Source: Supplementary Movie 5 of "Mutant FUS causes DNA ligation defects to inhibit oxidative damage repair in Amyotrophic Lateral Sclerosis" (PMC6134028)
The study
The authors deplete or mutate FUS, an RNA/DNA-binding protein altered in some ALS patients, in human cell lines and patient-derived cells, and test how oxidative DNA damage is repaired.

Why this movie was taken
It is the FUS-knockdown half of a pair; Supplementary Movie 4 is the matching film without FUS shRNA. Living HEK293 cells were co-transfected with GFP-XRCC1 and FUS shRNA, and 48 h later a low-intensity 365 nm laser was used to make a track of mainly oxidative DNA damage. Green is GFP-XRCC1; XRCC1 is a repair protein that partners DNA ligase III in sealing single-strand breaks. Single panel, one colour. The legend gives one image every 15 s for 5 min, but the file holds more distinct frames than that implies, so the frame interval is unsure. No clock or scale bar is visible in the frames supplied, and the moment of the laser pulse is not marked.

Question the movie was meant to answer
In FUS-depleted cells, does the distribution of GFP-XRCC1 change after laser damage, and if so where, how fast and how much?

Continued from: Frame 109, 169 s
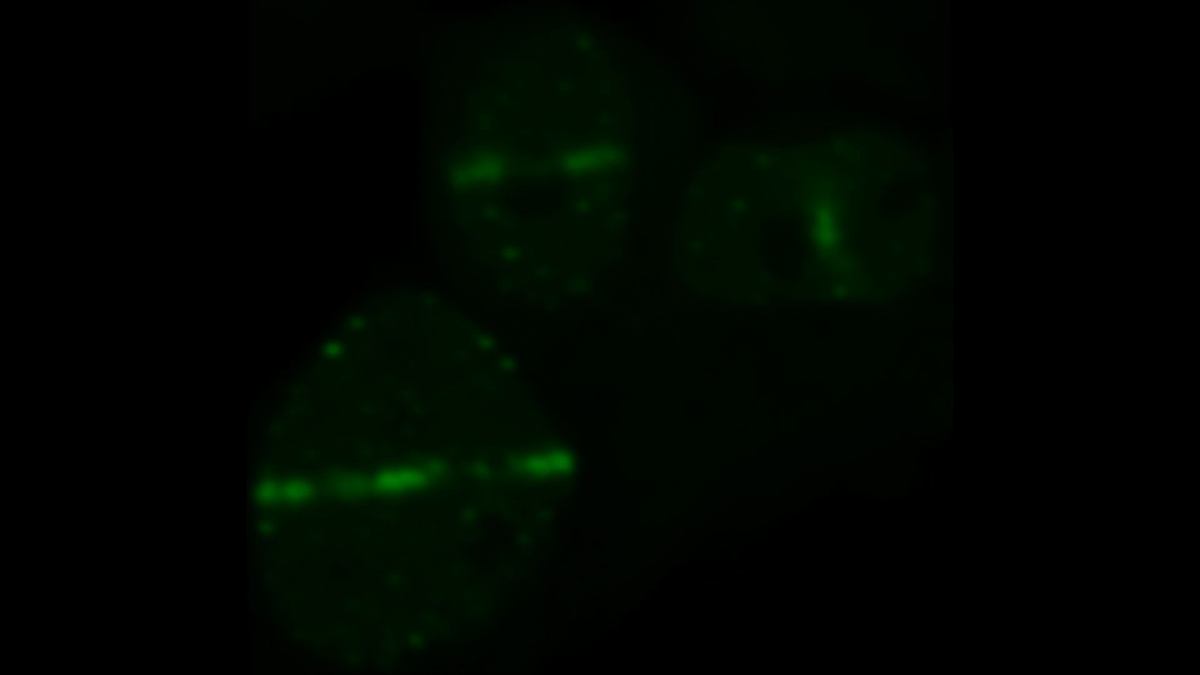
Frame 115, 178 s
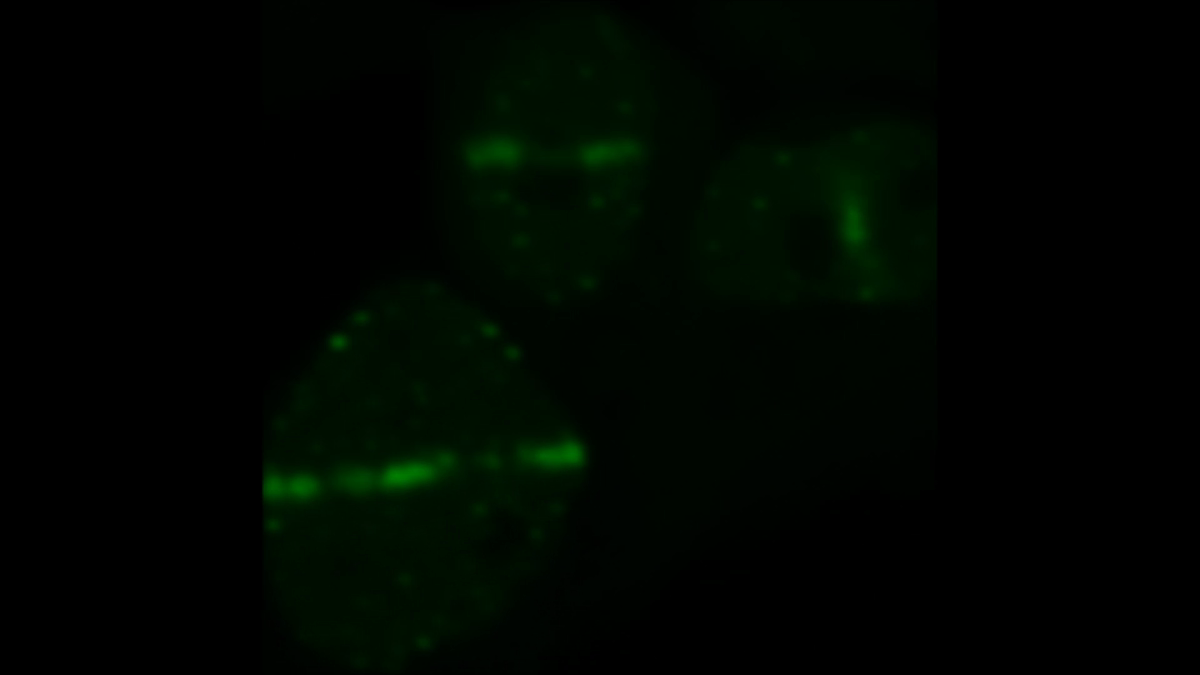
XRCC1 remains at its plateau on damaged chromatin in these FUS-depleted cells, with no clear recruitment or release over these 9 s. The largest nucleus keeps the same strong segments, weak stretch with its single spot, and rim foci; one track end now meets the edge of the cropped image, so any missing signal there is not XRCC1 unloading.

The upper nucleus turns again, by about 5°, and the foci below its track turn by a similar angle, so old foci and new damage still move as one body with the chromatin. One of these foci dims while another sharpens, probably through tilt or focus.

In the nucleus with two nucleoli, the bright segment moves away from the foci on one side by several per cent, beyond what its neighbours show. This nucleus is probably deforming or tilting, which could also explain why the segment looks slightly softer without XRCC1 being released.

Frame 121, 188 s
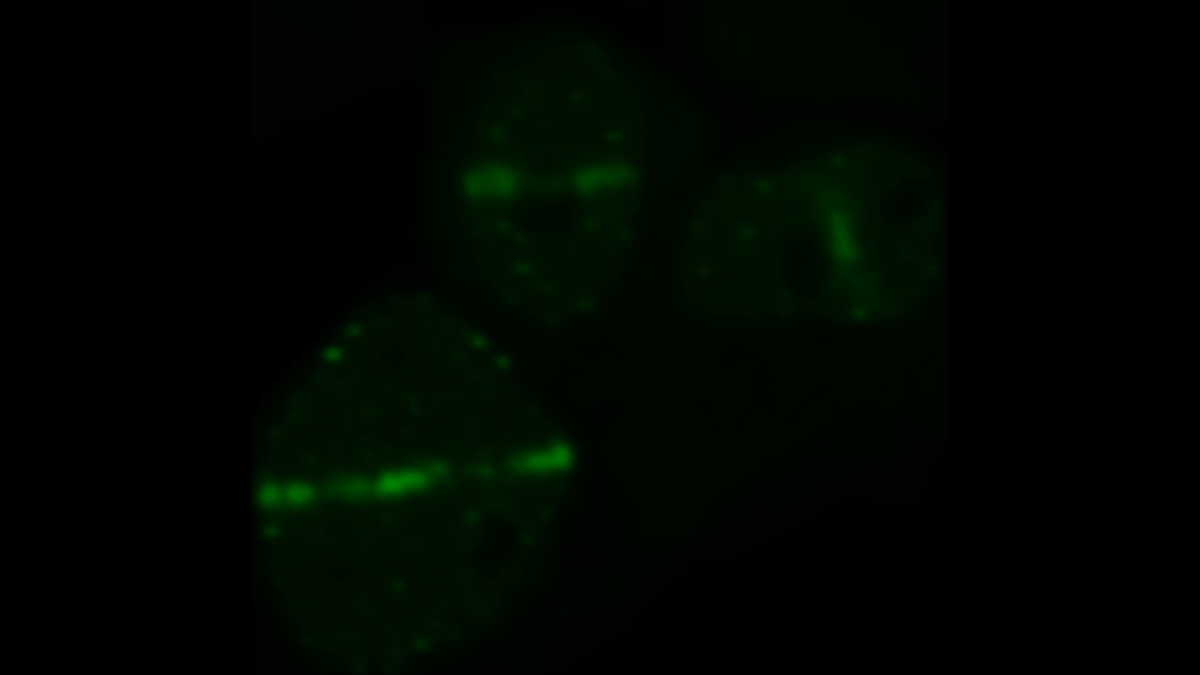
XRCC1 stays at its plateau on the damaged chromatin of these FUS-depleted cells, with no clear recruitment or release over about 10 s. The largest nucleus barely turns and keeps its strong segments, weak stretch and rim foci. Its track end at the image edge is now more fully in view and still bright, confirming that XRCC1 was cut off there by the crop rather than unloaded. The whole scene is about 3% smaller, so the narrower tracks are a scaling effect.

The nucleus with two nucleoli makes the main change. Its bright segment and foci turn the same way, the segment by roughly 8° and the foci by less, while the gap between them widens again relative to its neighbours. This supports the deformation or tilt suggested at 178 s, with XRCC1 still carried along by the chromatin.

The upper nucleus moves slightly closer to the largest one but turns only 1–2°. One focus beside its nucleolus fades while another emerges lower down, probably through a focal shift.

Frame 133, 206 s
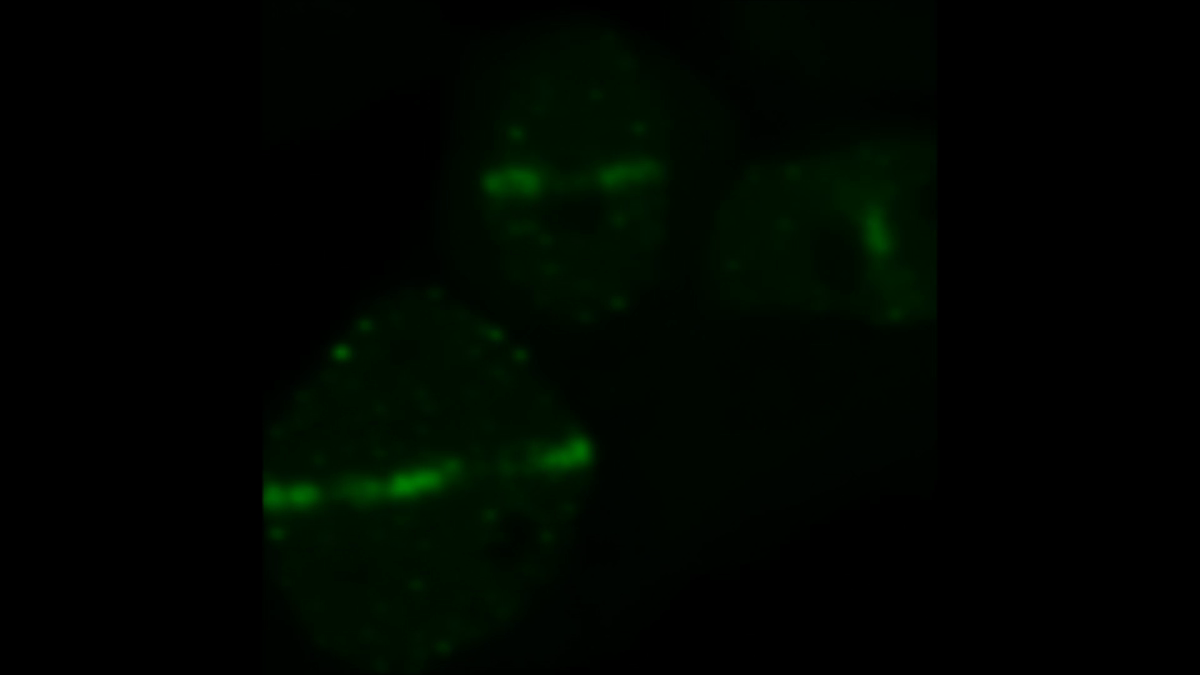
XRCC1 holds its plateau on the damaged chromatin of the largest nucleus, which keeps its strong track segments and rim foci. The single spot in its weak stretch weakens by 206 s and is now barely distinct, which could be local release or a small focal shift; it is too isolated to mark the start of unloading.

The upper nucleus keeps both arms and the weak link, and its track signal rises by about 10%. One lower focus fades as another near the edge sharpens, so this may be slow further capture or more of the track entering focus. The upper and largest nuclei turn only slightly, in the same direction, and appear wider, so this looks like whole-image movement and adds nothing about anchoring.

In the nucleus with two nucleoli, the bright segment has shortened while its core stays bright. It stood more upright at 197 s and then leaned back, while several foci on one side faded. This rocking again favours tilt or deformation over repair-linked release. The far side of this nucleus is now cropped out, so its signal there cannot be judged.

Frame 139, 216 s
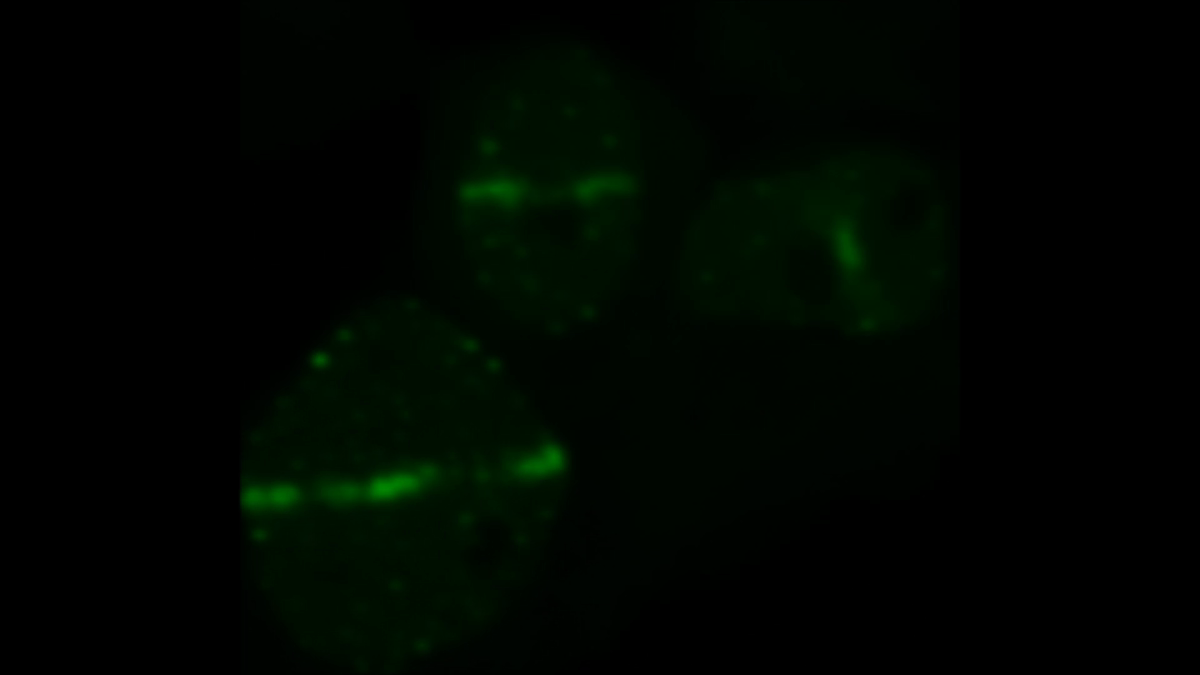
XRCC1 remains at its plateau on the damaged chromatin of these FUS-depleted cells, with no clear recruitment or release over these 10 s. In the largest nucleus, the strong segments and rim foci persist. The single spot in the weak stretch is a little clearer than at 206 s but stays dimmer than before it faded, so a focal change explains only part of its dimming at best and local release there remains open.

The nucleus with two nucleoli is back in view on its far side, where the second nucleolus reappears and no additional track is visible. Its bright segment keeps about the same length and lean but looks slightly softer, as do several of its foci, so focus or bleaching is as likely as unloading.

The upper nucleus keeps both arms. One arm becomes slightly more level and thickens toward the nucleolus, while some foci fade and faint ones emerge, probably through tilt or focus. The common shift and roughly 2–3% shrinkage are image movement and scaling, and say nothing about XRCC1.

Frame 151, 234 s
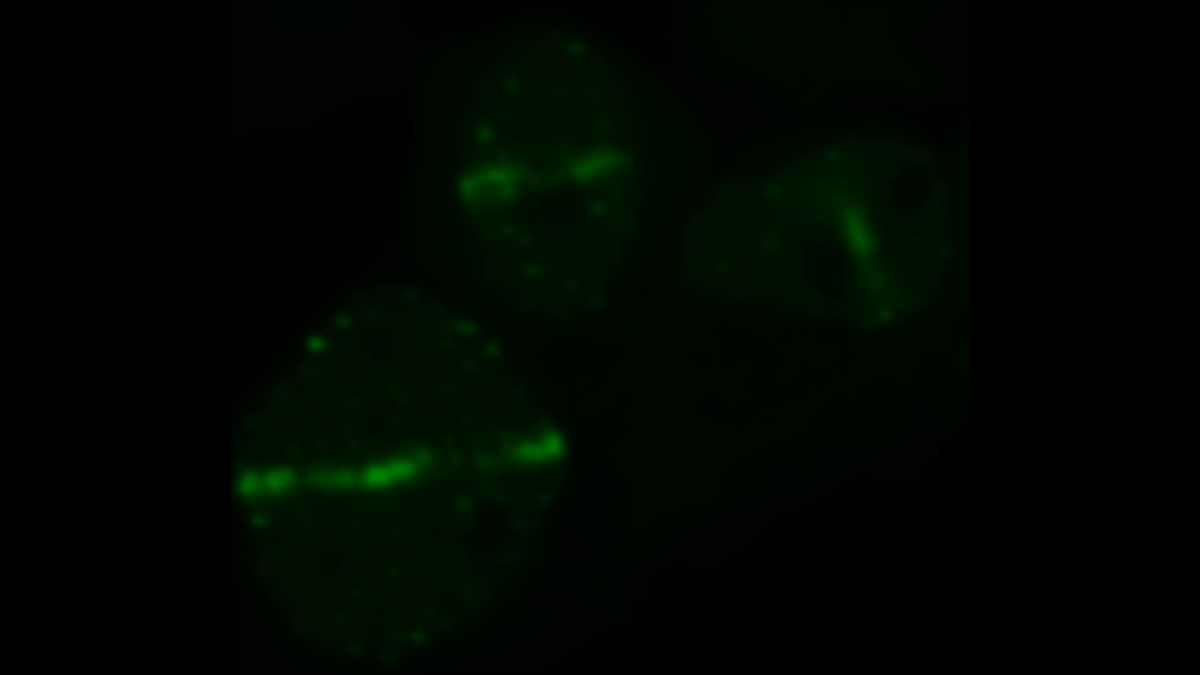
XRCC1 stays at its plateau on the damaged chromatin of these FUS-depleted cells, with no clear recruitment or release over 18 s. The largest nucleus does not turn, and it keeps the same strong segments, faint weak stretch and rim foci.

The other two nuclei turn in the same direction by about 5–6°, so this is not field rotation. In the upper nucleus, foci on both sides of the track turn by about the same angle as the arms, again fitting XRCC1 anchored to chromatin. One arm now looks forked toward the nucleolus, while a focus at one nuclear pole fades and another emerges at the opposite pole. This is probably tilt exposing another depth of the track, rather than spreading of XRCC1.

In the nucleus with two nucleoli, the bright segment, foci and nucleoli shift as expected for a nearly rigid turn. Fainter XRCC1 beyond the segment, toward an edge focus, becomes clearer, so the damaged line there still holds some XRCC1. This further weakens complete release as the cause of its early fading.

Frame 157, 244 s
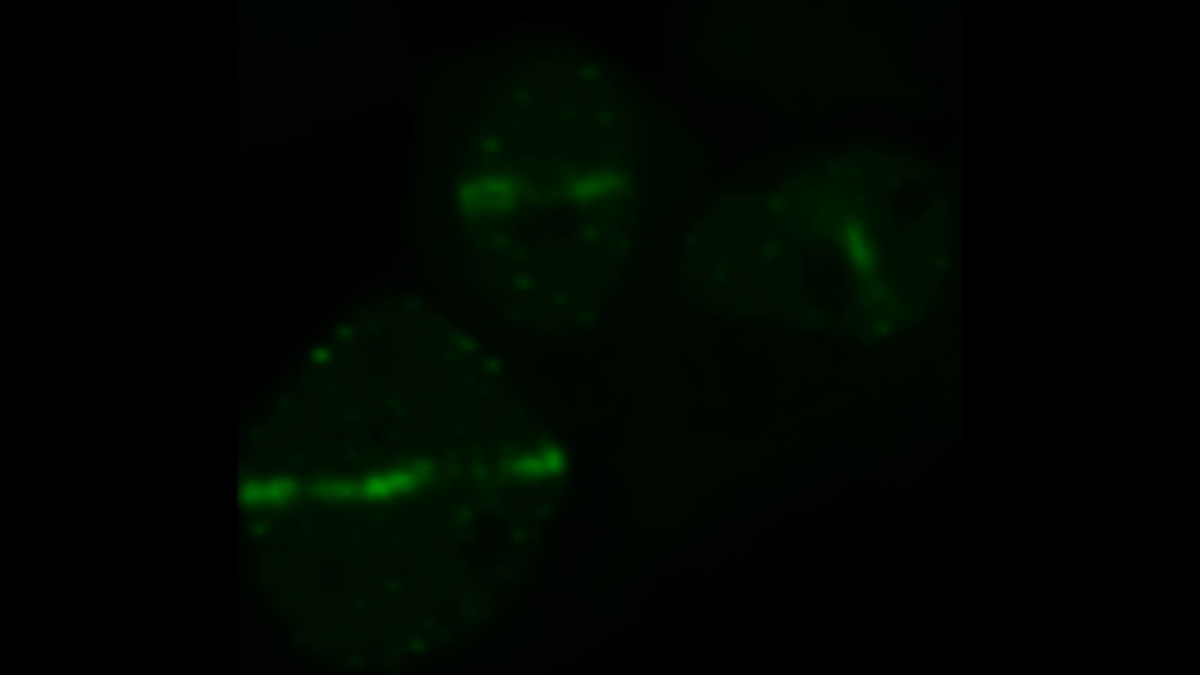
XRCC1 stays at its plateau on the damaged chromatin of these FUS-depleted cells, with no clear recruitment or release over these 10 s. The largest nucleus keeps its strong segments and rim foci; one track end again meets the cropped edge, and the spots in its weak stretch change little, within their usual flicker.

The upper nucleus turns by about 5°, more than the roughly 1° of the largest one, and its foci on both sides of the track turn about as far as the arms, so old and new XRCC1 sites still move as one body. The forked arm now fills in to a broad block while some foci dim and another sharpens. This supports the tilt explanation at 234 s rather than XRCC1 spreading along chromatin.

The nucleus with two nucleoli keeps its bright segment and the fainter XRCC1 leading to the edge focus. A few foci fade, probably through focus.

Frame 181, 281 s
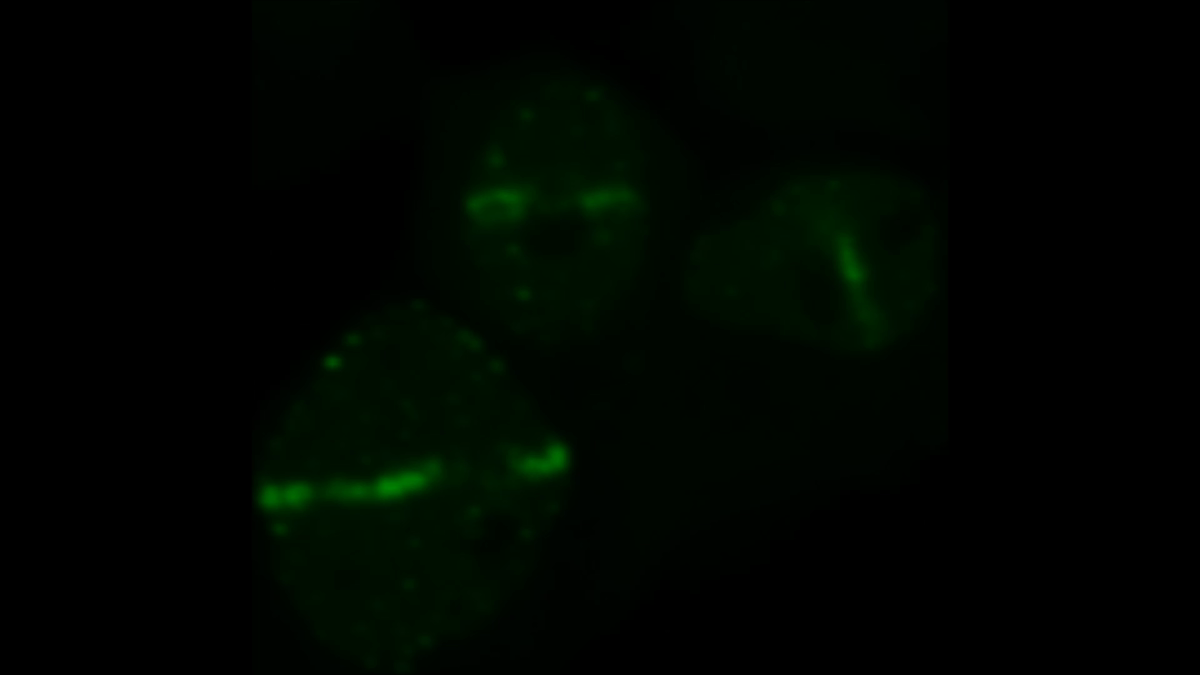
XRCC1 remains at its plateau on the damaged chromatin of these FUS-depleted cells: the main track segments stay bright in all three nuclei, with no general clearance by 281 s. The clearest local loss is in the largest nucleus, where the spots in the weak stretch fade by about 262 s and stay faint. XRCC1 may be leaving those few sites, but rim foci on the same side also dim or blur while the opposite pair persists, so slight tilt is more likely. The outer segment also hooks more steeply at the nuclear edge.

The largest and upper tracks end only about 1–3° from where they began, too little to test anchoring. The upper nucleus's broad arm now looks hollow, so its filled form at 244 s was a passing view, probably of another depth, not spreading.

In the nucleus with two nucleoli, XRCC1 now forms a more continuous line from the bright segment to the nuclear edge, and the line gains roughly 20% in signal while several foci fade, consistent with a focal shift bringing more of the line into view.

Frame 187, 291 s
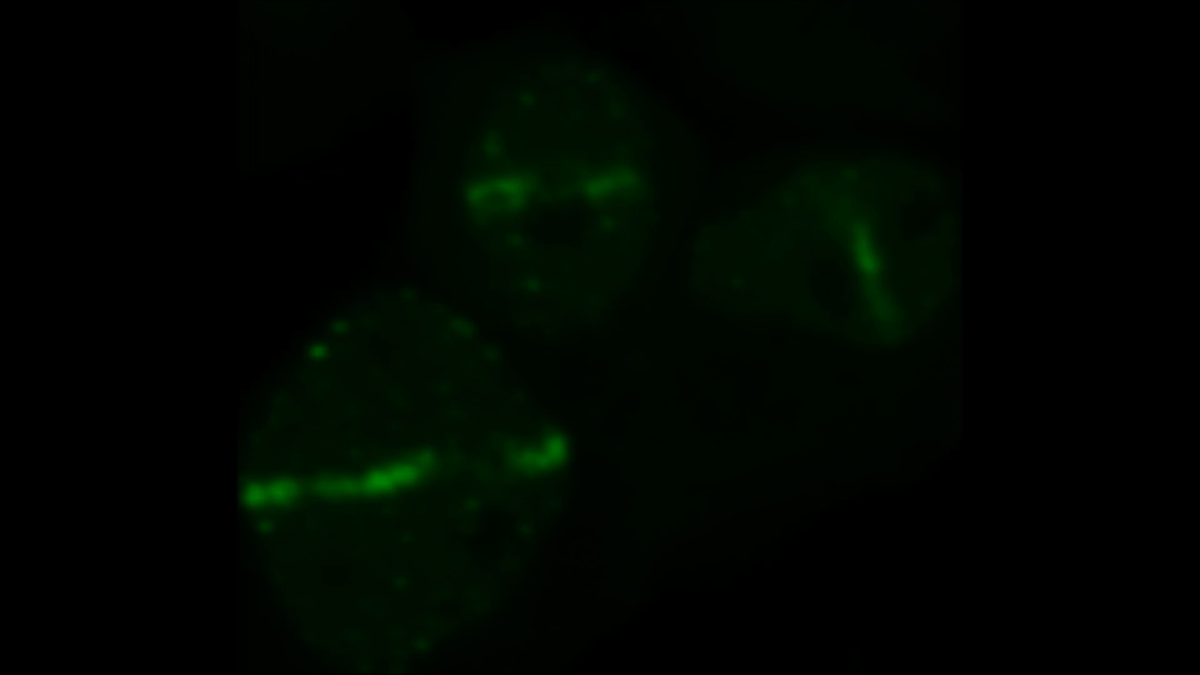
XRCC1 stays at its plateau on the damaged chromatin of these FUS-depleted cells, with no clear recruitment or release over these 10 s. In the largest nucleus it has now held for about two and a half minutes, after a rise that took roughly the first 140 s. Depleting FUS has therefore not prevented XRCC1 from gathering or staying. Retention over this time does not by itself mark failed repair: in other work, GFP-XRCC1 gathered on UVA-laser breaks within 5 min, stayed for 10–30 min even as poly(ADP-ribose) was degraded, and left only at 30–60 min (PMC3784821).

In the largest nucleus, the weak stretch stays faint, as does the outermost rim focus on the same side, while the opposite pair persists, so tilt still explains that fading better than local release. The upper nucleus turns by about 2–3° as its foci follow, again fitting anchored XRCC1, and some foci there emerge or sharpen, probably through focus. The nucleus with two nucleoli keeps its line to the nuclear edge. The scene is about 4% larger, so longer tracks are scaling, not spreading.

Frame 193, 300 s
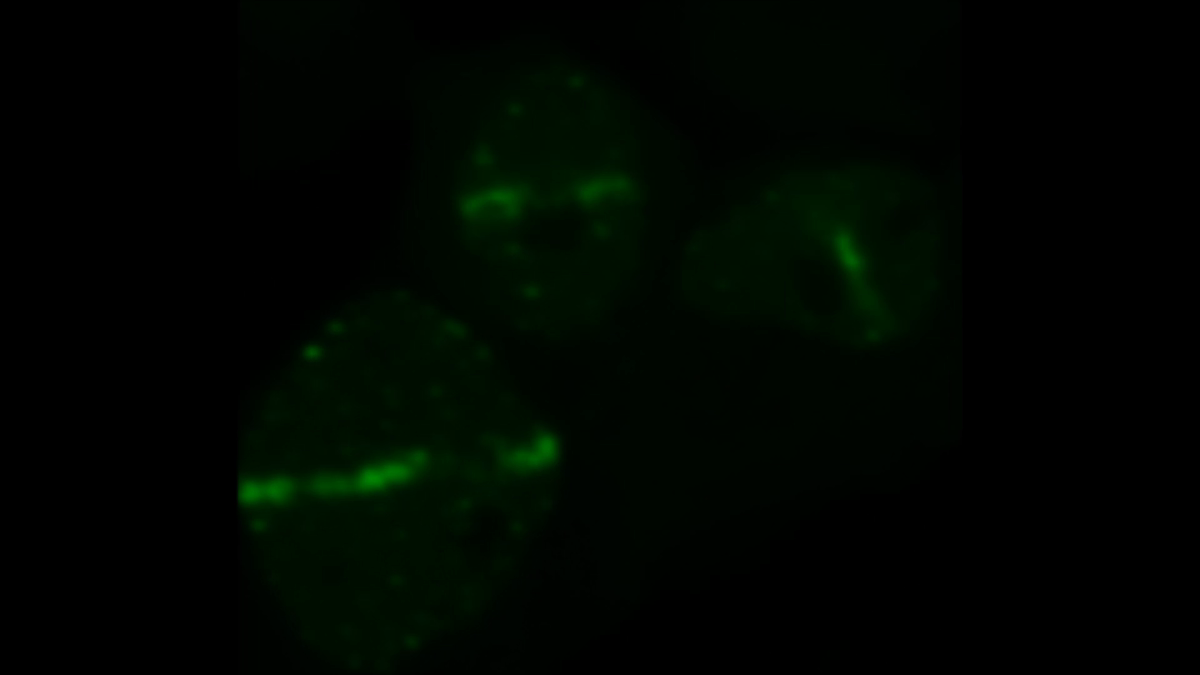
XRCC1 stays at its plateau on the damaged chromatin of these FUS-depleted cells, with no clear recruitment or release over these 9 s. The largest nucleus keeps its strong segments, faint weak stretch and rim foci, and loses only a track end to the cropped edge.

The main change is in the nucleus with two nucleoli. Its damage line leans by roughly 10° more, yet the nucleoli do not turn with it. This is therefore not a rigid rotation, and the nucleus is probably tilting or deforming while XRCC1 stays on the chromatin. The bright segment persists, the line still reaches toward the nuclear edge, and a focus emerges beside its end, probably through a focal shift.

The upper nucleus turns a few degrees, and foci on both sides follow the arms, again fitting anchored XRCC1. The hollow arm now looks like a single arch as its lower edge fades, so its changing outline still fits a shifting optical section better than spreading or unloading.

